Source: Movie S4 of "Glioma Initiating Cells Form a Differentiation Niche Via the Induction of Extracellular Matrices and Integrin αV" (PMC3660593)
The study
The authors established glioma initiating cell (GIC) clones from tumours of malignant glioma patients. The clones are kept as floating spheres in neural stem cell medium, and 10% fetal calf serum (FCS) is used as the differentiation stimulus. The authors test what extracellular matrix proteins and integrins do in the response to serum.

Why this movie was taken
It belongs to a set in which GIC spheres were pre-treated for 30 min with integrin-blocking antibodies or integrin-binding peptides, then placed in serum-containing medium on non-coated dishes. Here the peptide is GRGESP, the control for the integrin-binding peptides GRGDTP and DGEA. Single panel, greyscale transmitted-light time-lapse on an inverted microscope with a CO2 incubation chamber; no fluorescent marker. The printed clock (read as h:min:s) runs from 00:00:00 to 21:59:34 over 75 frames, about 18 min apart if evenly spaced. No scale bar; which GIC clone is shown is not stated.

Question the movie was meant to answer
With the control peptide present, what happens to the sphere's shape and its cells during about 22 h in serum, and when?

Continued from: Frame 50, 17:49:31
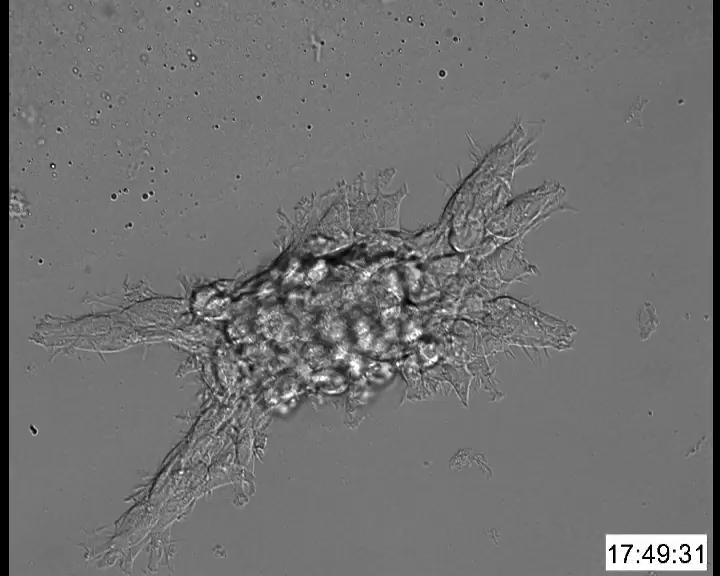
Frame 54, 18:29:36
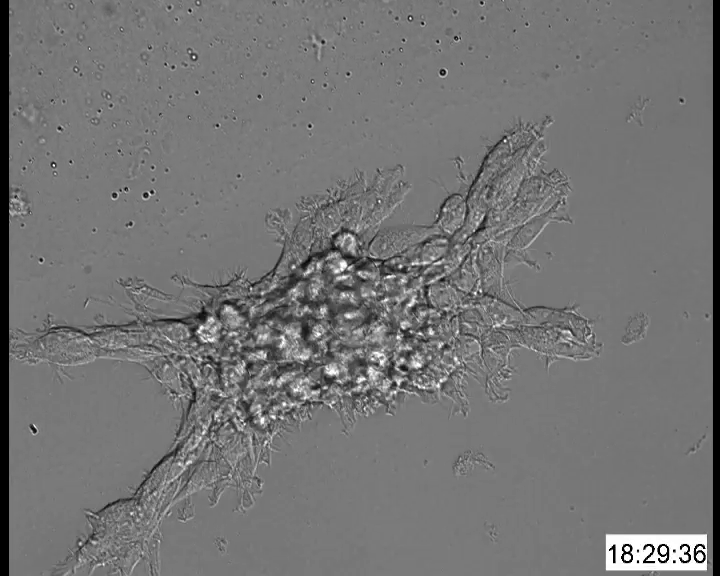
The glioma initiating cells are stretching their outgrowths into long arms while the core settles more closely onto the dish. The left and lower arms reach the edges of the field. The left one narrows around a smooth oval cell body near its front. The lower one thins, mainly after 18:09, into a tight neck behind a broad leading group, as expected if leaders pull by integrin traction on followers still held by cell-cell adhesion. This corrects my last note: followers had not permanently filled that neck, so stretching matters too.

Between the top sheet and upper-right arm, a taut concave edge appears by 18:09, and by 18:29 a smooth, flattened cell occupies the gap, so these neighbouring sectors are joining. Along the core's lower side, blurred overhanging domes give way to a sharp, spiky margin, probably as basal cells anchor there, though focus may contribute. Rounded cells still emerge along the upper rim. No cell has visibly detached.

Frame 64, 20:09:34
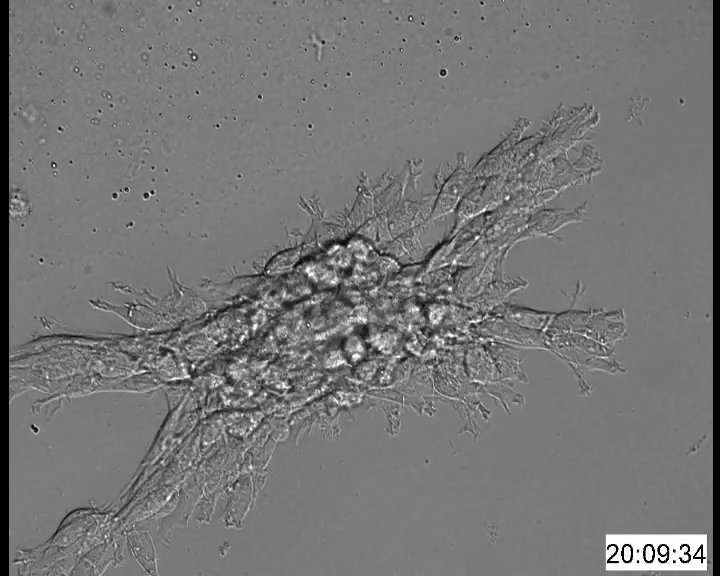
The glioma initiating cells are drawing the core out into an oblique, flatter mass, with elongated cells lining up between opposing arms. Its margins become streaked and continuous with the arms, mainly after 19:19, as expected if integrin-anchored groups pull in opposite directions while cell-cell adhesion transmits the tension. The left arm broadens into several parallel cells and the lower neck thickens as followers arrive, so its thinning was temporary. The upper-right and right arms advance more slowly. Cells fill more of the gap beside the top sheet, whereas a thin concave web between the left and lower arms, clear at 19:19, is largely gone by 20:09.

At least one cell very probably divides while the outgrowth continues. A cell that rounds up on the right arm by 18:39 shifts toward the core, and what is probably the same cell stands as a single large oval at the arm's base at 19:19. By 19:29 it is cleft down the middle, and by 19:39 two similar, touching round cells lie there, then flatten back among their neighbours, as expected of cytokinesis followed by re-spreading. Rounding alone is not proof: another cell rounds up near the lower arm at 19:19 but is angular and still single ten minutes later. No cell has visibly detached.

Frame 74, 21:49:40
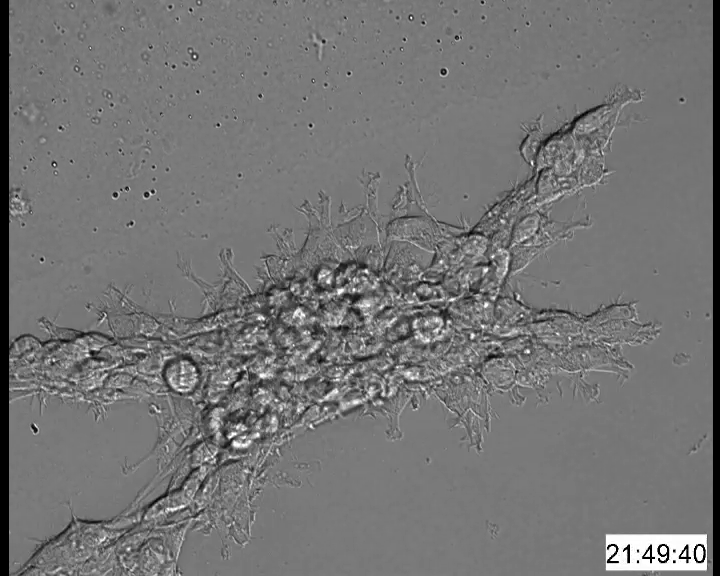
The glioma initiating cells keep pulling outward along the arms, so the core is now a low, stretched mound with a straight lower margin, probably under actomyosin tension between opposing arms. The upper-right arm narrows from 20:29 onward into a neck behind a broad leading group. Its tip advances, but a concave gap opens beside the top sheet, spanned briefly by thin straight strands, so the joining of these sectors that I described did not hold. The right arm lengthens steadily, the lower neck is thick to about 21:10 and thins again by 21:29, and by 21:49 a flat cell probes the angle between the left and lower arms.

Paired rounded cells at the left arm's base and the core's upper rim are clearest around 20:39, then flatten. The pair at the left arm is unequal, and its larger member rounds up beside a smaller cell that is already round, so it is not a dividing cell's two daughters. At the same arm base another large cell rounds up between 21:29 and 21:39 and shows a central bar at 21:49, as a cell entering mitosis with a metaphase plate would; it has not divided by then. No cell has visibly detached.

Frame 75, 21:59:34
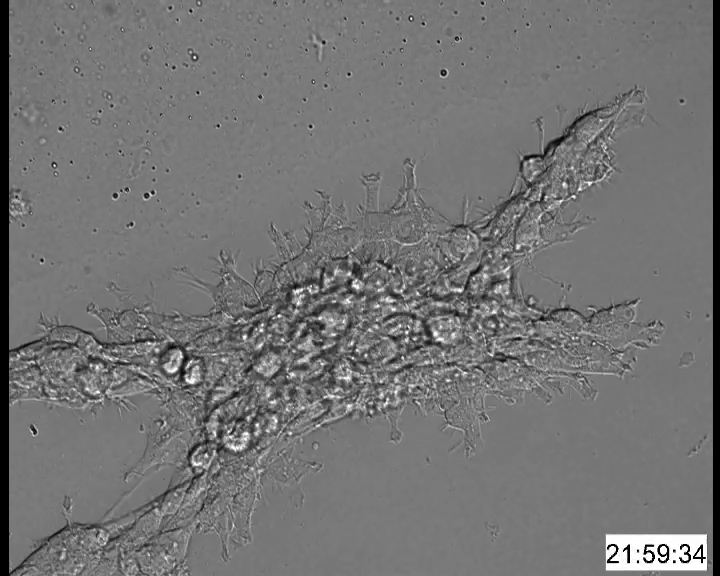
Another glioma initiating cell has divided while the aggregate stays spread. At the left arm's base, the round cell with a central bar is replaced within ten minutes by two smaller, touching round cells. They lie on either side of where the bar stood, as expected if it was a metaphase plate followed by anaphase and cytokinesis. This is the clearest division in the movie and, with the probable one on the right arm, shows that some cells still cycle after about 20 to 22 h in serum. A rounded cell at the lower neck could be another, but that is unproven.

Flat cell material now fills much of the space beneath the strand beside the top sheet, probably through renewed lamellar spreading, while the right and upper-right arm tips barely move; the left and lower tips lie beyond the field. With the control peptide, the sphere has thus gone from a lag with only fine basal processes, through slight widening from about 11:30 and clear spreading from roughly 13:10 to 13:40, to a stretched, multi-armed mass. Cell-cell adhesion probably still holds it together, and no cell has visibly detached.

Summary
Glioma initiating cells balance cell-cell cohesion, which keeps them in a sphere, against adhesion to the dish, which lets them spread. Serum supplies matrix proteins and signals, and GRGESP should leave integrins free to use them. For the first 10.5 h, seen only about every 100 minutes, the sphere stayed compact and shifted on the dish while its surface cells bulged and smoothed. By 10:30 it had nearly stopped moving and carried fine basal processes. Between about 11:20 and 12:00 it widened by just under a tenth, and by 12:30 basal processes persisted as fans and pairs, probably marking anchorage. From about 13:10 to 13:40 these became cell-sized extensions, and by 15:20 whole cell bodies were on the dish. From 16:00 to 17:20 they elongated into pointed groups, with leaders ahead of followers. Focus moved to the dish at 17:49, showing thin lamellae with concave, filament-fringed margins. By 22 h, long arms had drawn the core into a low, oblique mound, probably through actomyosin tension carried across cell-cell contacts, and the outlined area was more than three times that at 10:30. At least two cells apparently divided, and none visibly detached.

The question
The movie answers this clearly for shape and timing. With GRGESP, the sphere remained compact until about 11:30, widened and extended basal processes around 12 h (12:00:10), sent cells onto the dish from about 13:40 (15:20:11), formed pointed outgrowths (17:20:11) and ended as a connected, flattened, multi-armed mass (21:59:34). The control peptide therefore did not prevent attachment, spreading or outward movement. The companion movies support this: the IgG-control sphere enlarged its outline on nearly the same schedule (about 3.5-fold from 10.5 to 22 h, against about 3.4-fold here), so GRGESP caused no obvious delay. The GRGDTP sphere grew only about 1.2-fold by 21 h and the anti-αV sphere about 1.5-fold by 22 h, whereas the DGEA sphere spread later but reached about 3-fold. This fits a need for RGD-binding, αV-type integrins, but each condition is one sphere of different size, and thin lamellae may have been missed before the refocus. Without markers, the movie does not establish differentiation.

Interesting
First, the cells held as a sphere for about 11.5 h, then spread progressively for the next ten, with no sudden end point. They may need to secrete matrix, change integrin expression or loosen cortical tension first. The IgG-control sphere has a similar lag, though it already shows a basal fringe at 10:30, so the lag is not peculiar to the peptide; its cause is a guess. Fibronectin- or laminin-precoated dishes, protein-synthesis or Rho-kinase inhibition, and timed integrin staining could separate these.

Second, outgrowth was collective, with leaders, followers and necks that thinned and refilled, and no visible detachment. Cadherin contacts may transmit traction and coordinate invasion. I am confident of the connection, less so of the mechanism. N-cadherin blockade, mosaic nuclear labelling, traction microscopy and laser cutting of a neck would test it.

Third, cells divided while the sphere was spreading. A rounded cell at the right arm's base became two between 19:19 and 19:39, and a round cell with a central bar at 21:49 became two touching cells by 21:59, so serum-driven spreading does not stop every cell cycling. The second is the more certain, because its plate is visible; the fate of the daughters is unknown. Histone-GFP imaging, EdU and staining for SOX2, nestin and GFAP would show whether stem-like or differentiating cells divide.

